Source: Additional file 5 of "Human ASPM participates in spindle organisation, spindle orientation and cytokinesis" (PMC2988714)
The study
ASPM is a spindle pole protein whose gene is mutated in primary microcephaly, a disorder with a small brain. The authors reduce ASPM by siRNA in cultured human U2OS osteosarcoma cells and film living cells to examine its role in cell division.

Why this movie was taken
It is a control. The cells received GL3 siRNA, which targets firefly luciferase, and serve as the comparison for cells given ASPM siRNA. Imaging was done about 72 h after transfection. Single-panel phase contrast, no fluorescent marker, ×40 oil objective, glass-bottomed dish at 37 °C, viewed through the dish so that the image plane is parallel to the growth surface. The methods give one image per minute for 4 h, which fits the 241 frames. No clock or scale bar is visible in the first and last frames.

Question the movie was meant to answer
In a control cell, does division occur during filming, and if so how is it oriented relative to the dish surface and what is its outcome?

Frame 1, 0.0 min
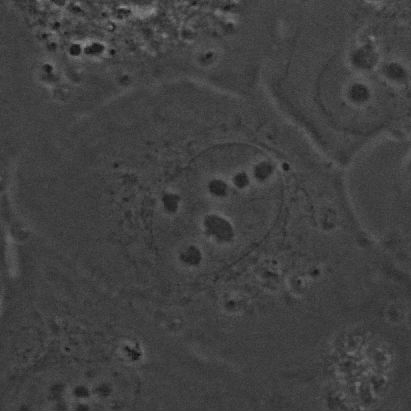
These are U2OS osteosarcoma cells spread on glass, and the central cell is in interphase. Its nuclear envelope is a thin, nearly continuous rim, and six nucleoli stand out inside it because they are packed with RNA and protein that retard light, so ribosome production has not been shut down for division. The nucleoplasm between them is smooth, with no condensed chromosomes. Organelles, probably mitochondria and vesicles, gather around the nucleus, and the thin cytoplasm extends far outward, as expected of an adherent cell that has not rounded up. Neighbours at the edges also show nuclei with nucleoli.

In dividing human cells generally, chromosomes condense, nucleoli disassemble, the envelope breaks down and a bipolar spindle forms. Astral microtubules, pulled by dynein at the cortex, position that spindle and so set the cleavage plane. In adherent cells the spindle usually lies parallel to the substrate, leaving both daughters attached. ASPM acts at the spindle poles, and its loss could disturb this.

Here the siRNA targets luciferase, which these cells lack, so ASPM should be intact. The movie tests whether such a cell divides, in what orientation and with what outcome. A large nucleus with many nucleoli may suggest G2, but a single phase-contrast frame cannot establish that.

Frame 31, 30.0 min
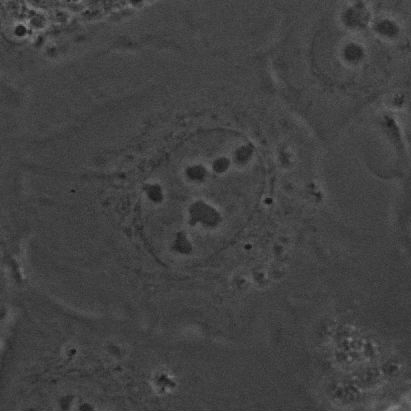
The central cell stays in interphase, still spread flat with its nuclear envelope intact and all six nucleoli present, so it has not visibly entered mitosis. Its whole nucleus rocks, though: the nucleoli turn together by about 15° up to 22 min and then swing back most of the way by 30 min. Because they keep their spacing, the nucleus probably turns as one body, pushed by microtubule motors or actin, rather than the nucleoli drifting separately.

The nucleoli are also being remodelled. The notch in the largest, slight at first, deepens from about 15 min and gives it an angular outline, and by 25 min the lowest has become wedge-shaped. Nucleoli are liquid-like condensates, shaped by ribosomal RNA synthesis and the chromatin around them. Chromatin reorganising late in G2 could deform them this way, but ordinary interphase remodelling or a slight tilt or focus change could too. The nucleoplasm shows no clear condensed threads, so I would not call this prophase.

Dark granules around the nucleus, probably lysosomes or lipid droplets, change position between frames, consistent with motor-driven transport along microtubules. The neighbours shift relative to this cell, so the sheet is motile. The bright border with the upper neighbour fades, probably because the margins there flatten or overlap.

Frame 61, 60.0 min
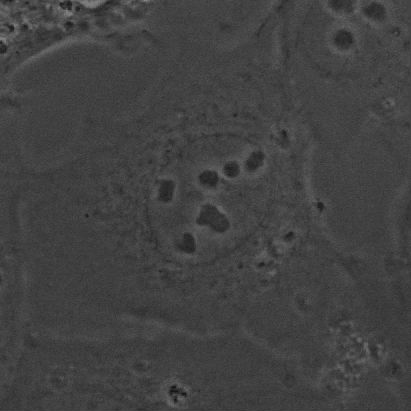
The central cell remains in interphase an hour into filming: it is still spread flat, all six nucleoli persist, and the nucleoplasm is smooth, with no condensed chromosomes. Its nuclear envelope can still be traced, although the rim is fainter at 60 min; with the nucleoli intact, a small focus change explains this better than breakdown.

The nucleus rocks a second time. Its nucleoli turn together by about 15° up to 46 min and are back near their starting orientation by 50 min, so the earlier turn was not an isolated event. Competing forces on the nucleus, from microtubule motors or actin, would do this.

Nucleolar remodelling continues slowly. The largest nucleolus narrows and becomes more elongated, and the one nearest the left side of the nucleus takes on a block-like outline from about 50 min. Their arrangement relative to one another hardly changes, probably because surrounding chromatin holds them in place while their surfaces deform. This fits late G2 but does not distinguish it from ordinary interphase.

Granules beside the nucleus keep regrouping, consistent with intermittent motor transport. The borders with neighbours shift as well, and the right-hand margin becomes sharper from about 40 min, suggesting local ruffling or slight retraction. Since the cell has not rounded up, I would not call this mitotic entry.

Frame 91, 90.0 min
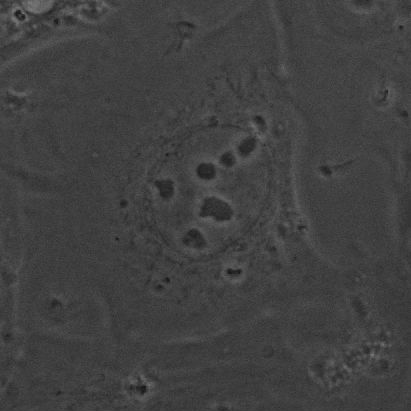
The central cell is still in interphase, and the most distinct event is a swing of its whole nucleus. The six nucleoli turn together by about 30° up to 75 min, then swing most of the way back by 90 min. Because they keep their relative positions, they are probably held in a chromatin network that rotates with the envelope. In other cells, dynein, kinesin and actin forces reaching the nucleus through LINC complexes cause such turning; an imbalance that reversed would fit, but the motors are not visible here. The swing is not spindle rotation, since the envelope remains traceable and no chromosomes have condensed.

The lowest nucleolus becomes lobed with paler patches and the left one loses its block shape, so remodelling continues without nucleolar breakdown. Dark branched folds appear on the surrounding cells and change within minutes, probably actin-driven membrane ruffles. The neighbour-facing margin lies closer to the nucleus, but the cell stays spread, with no mitotic rounding.

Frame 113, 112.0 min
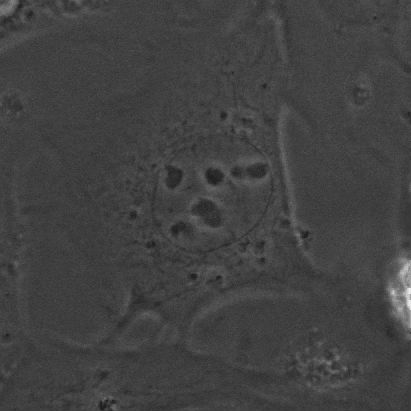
The central cell is still in interphase, but it has begun drawing in its margins while its nucleus turns again. The edge facing the right-hand neighbour moves closer to the nucleus and sharpens from about 101 min, and curved borders appear below the cell from 105 min, leaving a tapered strand of cytoplasm by 112 min. Weakening adhesions with continued actomyosin contraction would do this. It could be the start of mitotic rounding, but ordinary migration or pushing by neighbours fits equally well.

The nucleoli first tilt slightly further in the earlier direction, then from 97 min swing back about 30° together, past the orientation they had at the start of filming, so the nucleus rocks rather than making a single swing. Two of them also lose material: the smallest and the lowest shrink by about a quarter from roughly 100 min, while the others keep their size. Selective shrinkage suggests that nucleolar disassembly may be starting, more than a focal shift would. The two rightmost nucleoli now nearly touch; fusion is possible, but overlap would look similar.

The envelope is a clear, intact rim and no chromosomes have condensed, so division has not begun. A bright, thick body, either a rounded cell or one loosely attached, enters beside the neighbour at 107 min.

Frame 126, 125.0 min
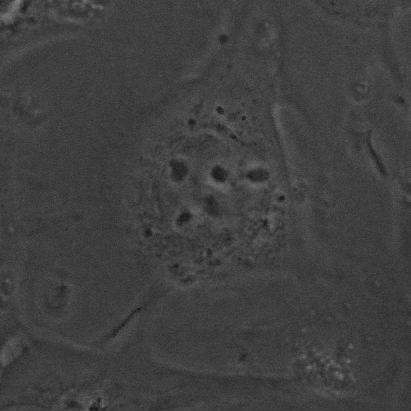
The central cell is now probably entering mitosis: its body contracts around the nucleus while its nucleoli disassemble. The lower margin draws inward from about 116 min, stretching the cytoplasmic strand into a thin tether, and granular cytoplasm crowds the nucleus by 121 to 125 min. In other cells, CDK1-cyclin B1 triggers degradation of the integrin activator kindlin, which takes focal adhesions apart (PMC9106588), while RhoA-driven actomyosin stiffens the cortex and retraction fibres keep the rounding cell anchored. This favours mitotic rounding over the migration I left open earlier, although the cell is not yet a bright sphere.

The small nucleolus beside the rightmost one fades steadily and is gone by 119 min without that neighbour clearly enlarging, so dissolution fits better than fusion. The largest loses over a third of its area by 125 min, as would follow if CDK1 is shutting down ribosomal RNA synthesis, though a focal shift may exaggerate this. The nucleus keeps turning in the direction it took before, by roughly another 15° up to about 120 min. The envelope rim stays traceable until about 121 min and is then hard to follow; breakdown may be near, but a thickening cell could also hide it. Five nucleoli remain, and no condensed chromosomes or spindle are resolved, so late prophase is my best guess.

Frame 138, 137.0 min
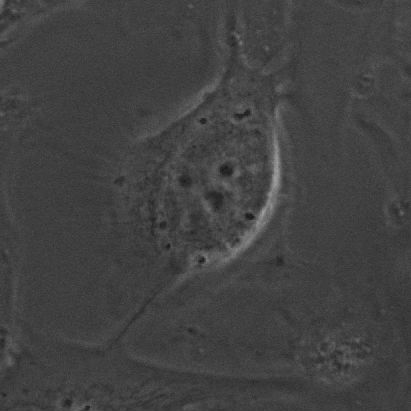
The central cell is rounding up while its nucleoli dissolve, which greatly strengthens the case for mitotic entry; late prophase remains the best fit. The nucleolus nearest the right-hand neighbour shrinks and fades between 129 and 132 min and is gone by 133 min. The lower left one is lost by 135 min. Three remain: the large central one, one now compact and round, and the upper left one, which pales at 133 to 135 min but is distinct again at 137 min, so tilt or focus explains its dip better than dissolution. Disassembly is therefore staggered from one nucleolus to the next. The nucleoplasm turns grainy, probably from condensing chromatin, but no individual chromosomes are resolved.

From 131 min the right and lower margins pull into a smooth convex curve with a bright halo, a sign that the cell is thickening there; the upper left edge follows by 135 min. Cortical actomyosin tension and rising osmotic pressure probably drive this. The left side is still spread, and the lower tether persists like a retraction fibre. Part of an oval nuclear outline remains traceable, so envelope breakdown is not yet evident.

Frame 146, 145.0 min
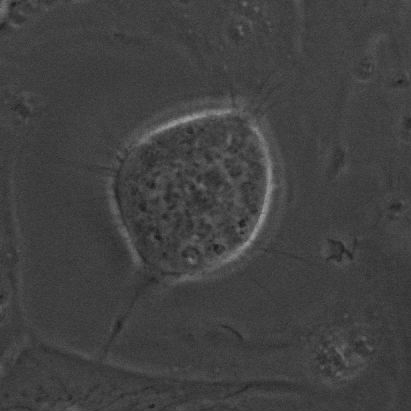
The central cell nears the end of rounding and loses its last nucleoli, so it has probably broken down its nuclear envelope and entered prometaphase. The upper left nucleolus fades by 142 to 143 min, the large lower one by 144 min, and the compact round one is no longer distinct at 145 min. The envelope arc, still traceable at 139 min, cannot be followed from 140 min. By 144 to 145 min coarse mottling fills the former nuclear area without a boundary, probably condensed chromosomes mixed with organelles; neither individual chromosomes nor a spindle is resolved, so spindle orientation cannot yet be judged.

The left margin draws in from 140 min, and the neck toward the upper neighbour collapses between 142 and 144 min, but corners still remain at that neighbour and at the lower tether. Thin retraction fibres persist at these sites, on the left flank and along the tether. In other cells, rapidly retracting edges recruit the spindle-orienting Gαi1-LGN-NuMA complex to the base of such fibres, turning the spindle axis toward them (PMC4910015).

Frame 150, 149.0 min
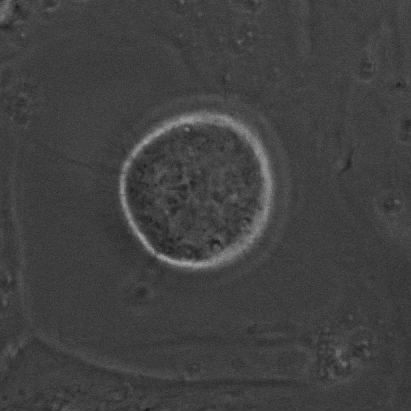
The central cell completes its rounding here. Its remaining corners, at the lower tether and the upper neighbour, are drawn in, and by 149 min a nearly circular, thick halo surrounds it, as expected when a tense actomyosin cortex balances internal pressure. The long tether, clear at 146 min, is a short stub at 147 min and no longer connects by 149 min. A small dark remnant stays behind on the dish where it was attached, so the tether probably broke off or was shed rather than being fully withdrawn. The other retraction fibres fade too, though the focal plane may now lie above the glass; a faint one persists on the left.

Inside, the coarse mottling resolves into separate dark bodies at 146 min, probably condensed chromosomes, and by 147 to 148 min they lie in a smoother central region enclosed by darker granular cytoplasm, with vesicles at the lower margin. A forming spindle excluding organelles would do this. Short dark bars in the centre at 149 min are not yet aligned in a plate, which fits prometaphase. Spindle orientation still cannot be read.

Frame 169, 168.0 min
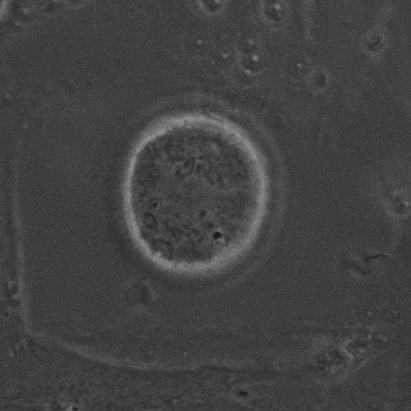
The central cell aligns its chromosomes and then separates them, passing from prometaphase through metaphase into anaphase. Dark chromosome bars, scattered at 152 min, gather toward the equator by 155 to 158 min and form a narrow row across the cell by 162 min, still present at 165 min. Kinetochore microtubules and chromosome-arm motors probably drive this congression.

At 166 min the row has loosened into two roughly parallel rows of dots, and by 167 min the two sets lie well apart with a cleared zone across the equator. Anaphase therefore began between 165 and 167 min, about 25 min after the envelope was lost from view. By 168 min the upper set is a curved cluster of short bars, while the lower one is mixed with granules. In other cells, APC/C triggers separase to cut cohesin once the checkpoint is satisfied.

The plate appeared edge-on and the sets part within the image plane, so the spindle lies roughly parallel to the dish, though slight tilt is possible. The cell lengthens slightly along this axis, but no furrow is visible yet.

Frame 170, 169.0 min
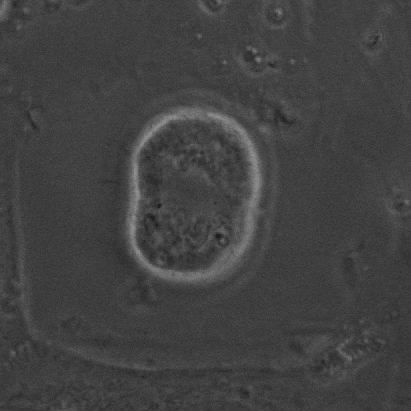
The central cell begins cytokinesis within this minute, 2 to 4 min after anaphase onset. Its equator draws in on both sides and narrows by roughly 15%, while the cell lengthens by about a tenth along the spindle axis, giving an early peanut shape. In other cells, the central spindle and astral microtubules focus Ect2 and RhoA activity at the equatorial cortex, where an actomyosin ring then contracts; that is probably happening here. Anaphase B sliding of spindle microtubules and cortical dynein may drive the lengthening, though cytoplasm squeezed out by the furrow would also contribute.

The cleared zone between the chromosome groups becomes deeper and now has a curved upper border, as expected if the sets are still separating and a central spindle excludes organelles. Individual chromosomes are harder to resolve than before. The furrow crosses the spindle axis near mid-cell, and both similar-sized halves stay in view, which supports a symmetric division roughly parallel to the dish.

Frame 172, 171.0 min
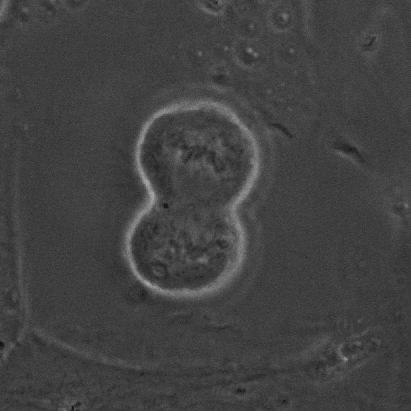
The central cell's cleavage furrow is ingressing fast: the equator loses about a third of its width in two minutes, turning the early peanut into two rounded lobes joined by a broad neck. Both sides move in about equally, as expected of a contractile ring closing around the whole equator, where myosin II probably constricts actin. The cell lengthens by another seventh or so, probably through anaphase B and displacement of cytoplasm from the neck toward the poles.

The upper chromosomes resolve again as a dark band of short bars across their lobe; a less certain band forms in the lower lobe, farther from the equator than before. They are still condensed and no new envelope is visible, so late anaphase fits best. The smooth zone between them and the neck probably holds the central spindle.

The furrow passes between the two sets, and both lobes are similar in size and stay in view, strengthening the case for symmetric division roughly parallel to the dish. The halves are still joined, so abscission has not occurred.

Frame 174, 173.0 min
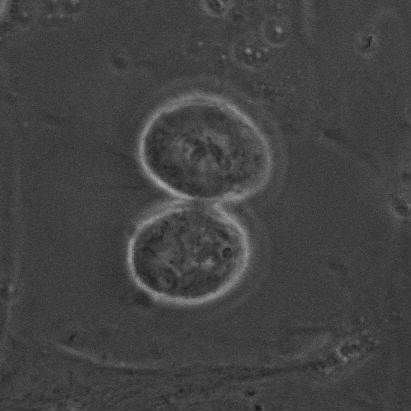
The central cell has nearly closed its cleavage furrow. The neck loses about a third of its width by 172 min and well over half of the remainder by 173 min, leaving only a narrow connection between two daughters. The actomyosin ring probably drives this, with cortical tension in the rounded daughters helping to squeeze cytoplasm out of the thinning neck. The closing neck probably bundles central-spindle microtubules into an intercellular bridge, but no midbody is resolved and abscission cannot be claimed.

The daughters become ovals flattened along the spindle axis, while overall length grows by well under a tenth, so most of the change is now furrow closure rather than elongation. The upper chromosome band draws into a more compact central cluster, suggesting early telophase, though no new envelope is seen. The lower set cannot be separated from granules and vesicles.

Both daughters remain side by side in view, the upper slightly larger in outline, which supports a nearly symmetric division roughly parallel to the dish.

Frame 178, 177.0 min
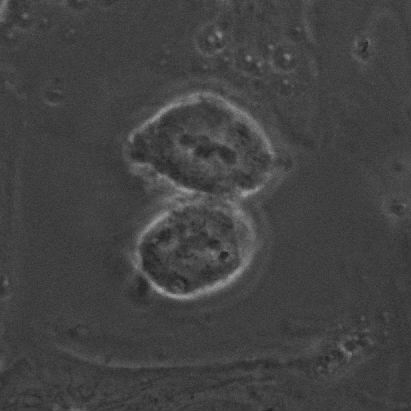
The daughters have stopped elongating and are starting to leave the rounded mitotic state, the upper one first. From 175 min the upper daughter loses its smooth oval outline and grows corners on both flanks, widening by about a tenth across the spindle axis. A small dark bulge appears on one flank at 176 min and is fainter by 177 min, probably a bleb or early protrusion, while a thin granular fringe spreads from the other flank toward the sister. As CDK1 activity falls, cortical tension normally relaxes and adhesions rebuild, perhaps guided by retraction fibres. The lower daughter changes less, with a small dark protrusion and a break in its halo.

The upper chromosomes merge from separate bars into thicker, smoother lobes by 176 to 177 min, which strengthens the case for telophase; an envelope may be reforming but is not resolved. The lower set remains unclear. The daughters stay closely apposed, and the paler, blurred junction hides any midbody, so abscission cannot be judged. Both remain in the image plane.

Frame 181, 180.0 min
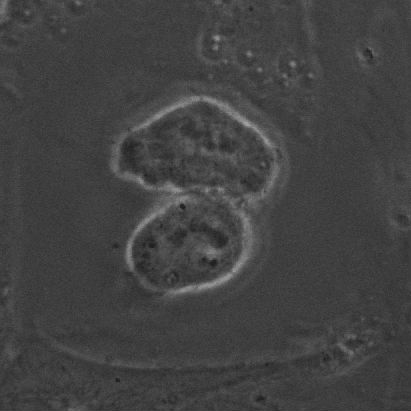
The upper daughter is respreading while its chromosomes pass through telophase, and the sister follows more slowly. Granular cytoplasm fills the thin fringe on the upper daughter's left flank by 179 to 180 min, and the bulge on its other flank merges into a new margin, so the cell widens by another 15% or so and becomes angular. Actin-driven protrusion, with adhesions rebuilding as cortical tension falls, would do this. The lower daughter stays oval and its small protrusion fades.

The upper chromosome lobes, distinct until 178 min, become faint and patchy, which fits decondensation, though flattening or a focal shift could contribute. The lower set is now readable: a curved, dark mass and a smaller lobe beside it emerge at 179 to 180 min. Both daughters therefore probably hold a chromosome mass, supporting two-way segregation.

The contact sharpens into a granular border, but no midbody is resolved, so abscission remains unknown.

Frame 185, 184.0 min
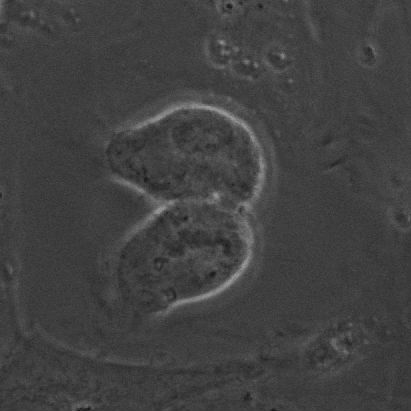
The lower daughter now joins its sister in respreading, so both are leaving the rounded state. From 181 min the lower daughter loses its bright halo at the end away from the sister, where a thin margin extends and lengthens the cell by 184 min. The upper daughter tapers on its left flank and loses the halo there by 183 min, while its opposite flank rounds and draws in. Rac-driven actin protrusion and renewed adhesion probably spread one end while contractile cortex persists elsewhere.

The lower chromosomes form a single curved band by 181 to 182 min, so the smaller lobe I described separately was probably part of it. Its concave side faces away from the sister, as expected when kinetochores have been pulled toward a spindle pole. It turns paler and lumpier by 184 min, while a faint oval surrounds the upper chromatin, suggesting decondensation and nuclear reassembly.

A bright spot and a dark dot mark the contact, but neither identifies a midbody, so abscission stays unknown.

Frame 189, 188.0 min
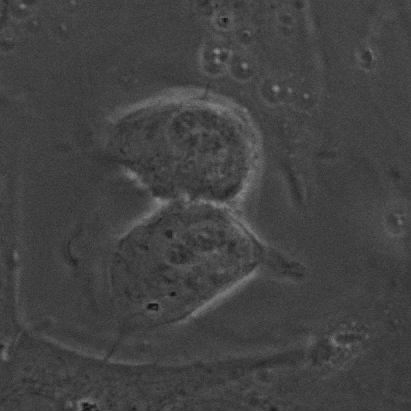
The lower daughter now drives most of the respreading. It pushes out a flat tongue on its right flank, just beginning at 186 min, a small fan at 187 min and a longer, striated process by 188 min. The smooth lower right edge meanwhile straightens into a taut margin and the cell becomes angular. Rac- and Arp2/3-driven actin assembly probably extends the tongue, while contractile bundles between new adhesions would straighten the edge. From 185 min a thin fibre also runs from its far end toward the bordering cell, either a new filopodium-like process or a retraction fibre coming into focus. The upper daughter loses its sharp left tip by 188 min, and its halo broadens and softens, consistent with flattening.

The lower chromatin band, distinct at 185 min, breaks into pale-rimmed patches by 188 min, and the upper nucleus shows mottled chromatin with a faint curved edge. Decondensation and envelope reassembly fit, but no nucleoli are certain.

The contact sharpens into a bright border; a midbody and abscission remain unresolved.

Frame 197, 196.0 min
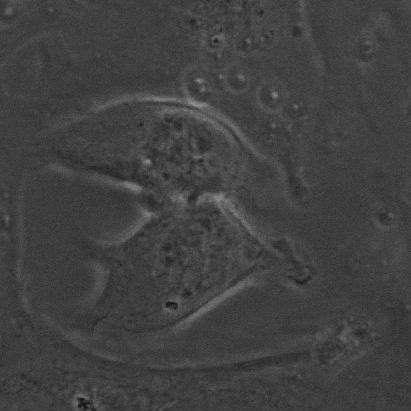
The upper daughter now takes over the respreading, flattening at both ends. From 189 min its left flank draws out into a long, tapered process that roughly doubles its reach by 196 min. The opposite flank stays rounded until about 192 min, then a thin margin separates from the cell body, and by 195 min it has become a broad lamella. Rac- and Arp2/3-driven actin probably pushes these edges outward while new adhesions hold them, perhaps guided by retraction fibres.

The lower daughter's right tongue ruffles but gains little length. Its left side forms a corner between concave arcs from 193 min, as expected where contractile actin bundles span adhesion sites.

A rounded outline encloses patchy, dark-spotted material in the upper daughter, most clearly at 192 to 193 min, supporting nuclear reassembly; reforming nucleoli are possible but uncertain. A small dark body recurs at the contact from 191 min, a candidate midbody, but abscission is not shown. Both daughters are spreading on the dish, consistent with a division parallel to it.

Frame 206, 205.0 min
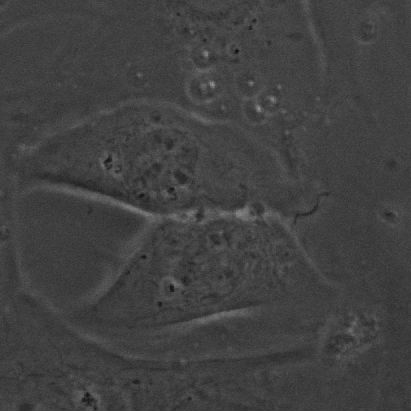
Both daughters are now returning to interphase, rebuilding nuclei as they flatten. In the upper daughter the nuclear outline, partial until now, is clear by 198 min, about 30 min after anaphase onset. Dark bodies inside it keep roughly the same arrangement through 205 min, one near the lower right becoming especially distinct. They are probably nucleoli re-forming as falling CDK1 activity lets ribosomal RNA synthesis resume, which firms up my earlier tentative reading. The lower daughter follows less clearly: two dark bodies hold their position inside a curved nuclear edge at 199 to 202 min. Each sister therefore probably has one main nucleus.

The lower daughter's left arcs merge into one nearly straight edge by 200 min, as its margin advances between adhesions. Its narrow right tongue ruffles until about 202 min, then gives way to a broad, thin lamella, probably through Rac-driven actin assembly. The upper daughter's halo fades as it thins.

The sisters' contact lengthens into a straight border. The dark body there persists throughout, strengthening the midbody interpretation, but abscission is not shown. Two similar-sized daughters remain spread side by side.

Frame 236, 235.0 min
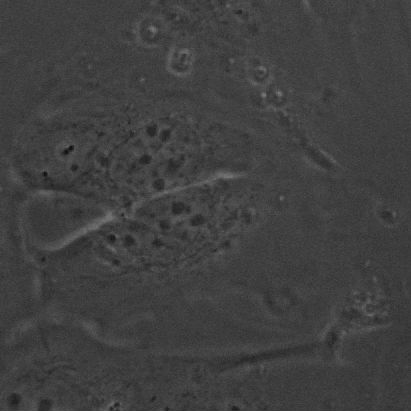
Both daughters are now established in early G1, with nucleoli rebuilt in each nucleus. The lower daughter, less clear at 205 min, shows several separate dark bodies by 211 to 215 min, and by 217 to 219 min about five rounded nucleoli lie within a traceable oval nuclear outline, some 50 min after anaphase onset. Its sister has a similar set, confirming my earlier reading. Renewed RNA polymerase I activity and condensation of nucleolar proteins probably explain their growth.

Spreading is not steady: the upper daughter extends a long process on its right flank by 210 to 215 min, then withdraws it by 220 min. The lower daughter's right margin forms a concave edge at 225 min and flattens again by 230 min, as alternating actin protrusion and myosin contraction would produce. The gap between the sisters' left flanks narrows sharply after 225 min as their contact lengthens and tilts.

The candidate midbody sits at the inner tip of this gap, sharpest around 215 to 225 min, then paler but still traceable at 235 min, so the sisters may well still be joined; abscission remains unproven. The control division thus ran roughly parallel to the dish and yielded two similar-sized, attached, nucleated daughters.

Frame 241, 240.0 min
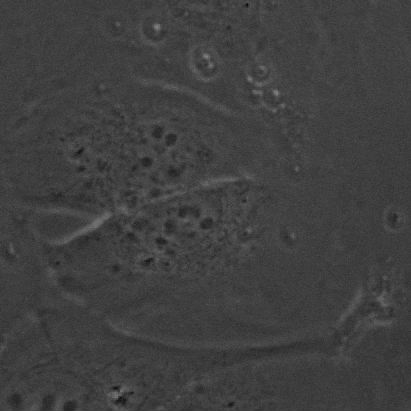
The daughters end the film as spread early G1 cells, now remodelling mainly at their edges. The gap between their left flanks loses more than a third of its height in 5 min, leaving a small wedge, as the upper daughter's edge advances toward its sister while the facing edge hardly moves. The upper daughter's outer flank loses a dark fold after 236 min and gains a bright curved border from 238 min, while the lower daughter's left margin draws inward. Actin protrusion and myosin contraction probably alternate here.

The nucleoli keep nearly the same arrangement. The largest in the lower daughter looks like a close pair from 239 min, through separation or a focal shift. Dark granules beside that nucleus move along its underside from 237 min, probably carried by motors on microtubules.

The candidate midbody is still faintly traceable at 238 min but not distinct at 240 min, when the contact partly fades as well, so focus may hide it and abscission remains unproven. About 75 min after anaphase onset, both daughters are attached and nucleated, a baseline from one control division that cannot by itself show what ASPM does.

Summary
A U2OS cell dismantles its interphase architecture, segregates its chromosomes and rebuilds two spread cells. It stays in interphase until about 112 min, with its nucleus rocking back and forth. From 116 min it retracts its margins, probably by actomyosin tension and weakened adhesion. Its smallest nucleolus shrinks from about 100 min and is gone by 119 min; the other five dissolve by 145 min. The nuclear envelope is lost from view at 140 min, so it probably breaks down around then, and rounding is complete by 149 min. Chromosomes form a row by 162 min, probably moved by spindle microtubules and motors, and separate between 165 and 167 min. A furrow appears at 169 min and nearly closes by 173 min, probably through a contractile ring. The daughters respread from about 175 min. The upper nuclear outline is clear by 198 min, and both nuclei hold nucleoli by about 219 min. At 240 min both are attached early G1 cells. Spindle, ring and motors are inferred, and abscission is not shown.

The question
Yes, this control cell divides during filming. Its spindle axis lies roughly parallel to the dish, and the outcome is two similar-sized, attached, nucleated daughters. The edge-on chromosome row (162 to 165 min), separation within the image plane (166 to 168 min) and furrow crossing that axis (169 to 173 min) show the orientation. Both daughters remain side by side and respread (184 to 240 min). This matches the usual behaviour of cultured human cells, in which the spindle lies parallel to the dish (PMC10047693). The answer is clear for occurrence and general outcome, but partial in detail: a single focal plane cannot exclude slight tilt, equal chromosome segregation is not measured, and final abscission is unproven. One control cell gives a reference, not evidence about what ASPM does.

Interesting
1. The nucleus rocks by about 15° twice in the first 50 min, swings about 30° and most of the way back between 60 and 90 min, then turns the other way by more than 40° between 97 and 120 min, as the cell begins to retract. Competing motor or actin forces could do this. In other cells, BICD2 recruits dynein to nuclear pores specifically in G2 (PMC2850381), which offers a possible cell-cycle link. I am confident of the turning, unsure of the link. Track nuclei with labelled centrosomes and a G2 reporter, then disrupt BICD2, dynein or LINC complexes.

2. Nucleoli dissolve one by one, the smallest by 119 min and the last at about 145 min. Differences in size, local transcription or surrounding chromatin could set the order. I am fairly sure of the stagger, although focus affects exact times. Image labelled RNA polymerase I and fibrillarin in z-stacks, with and without CDK1 inhibition.

3. The last attachments, at the lower tether and upper neighbour, lie within about 20° of the later division axis. Their retraction may have guided its in-plane orientation, since in other cells the spindle axis follows rapidly retracting edges (PMC4910015). Confidence is low, since this is one cell and a fibre on the left persisted across that axis. Use micropatterned adhesion or laser-cut fibres while imaging the spindle.

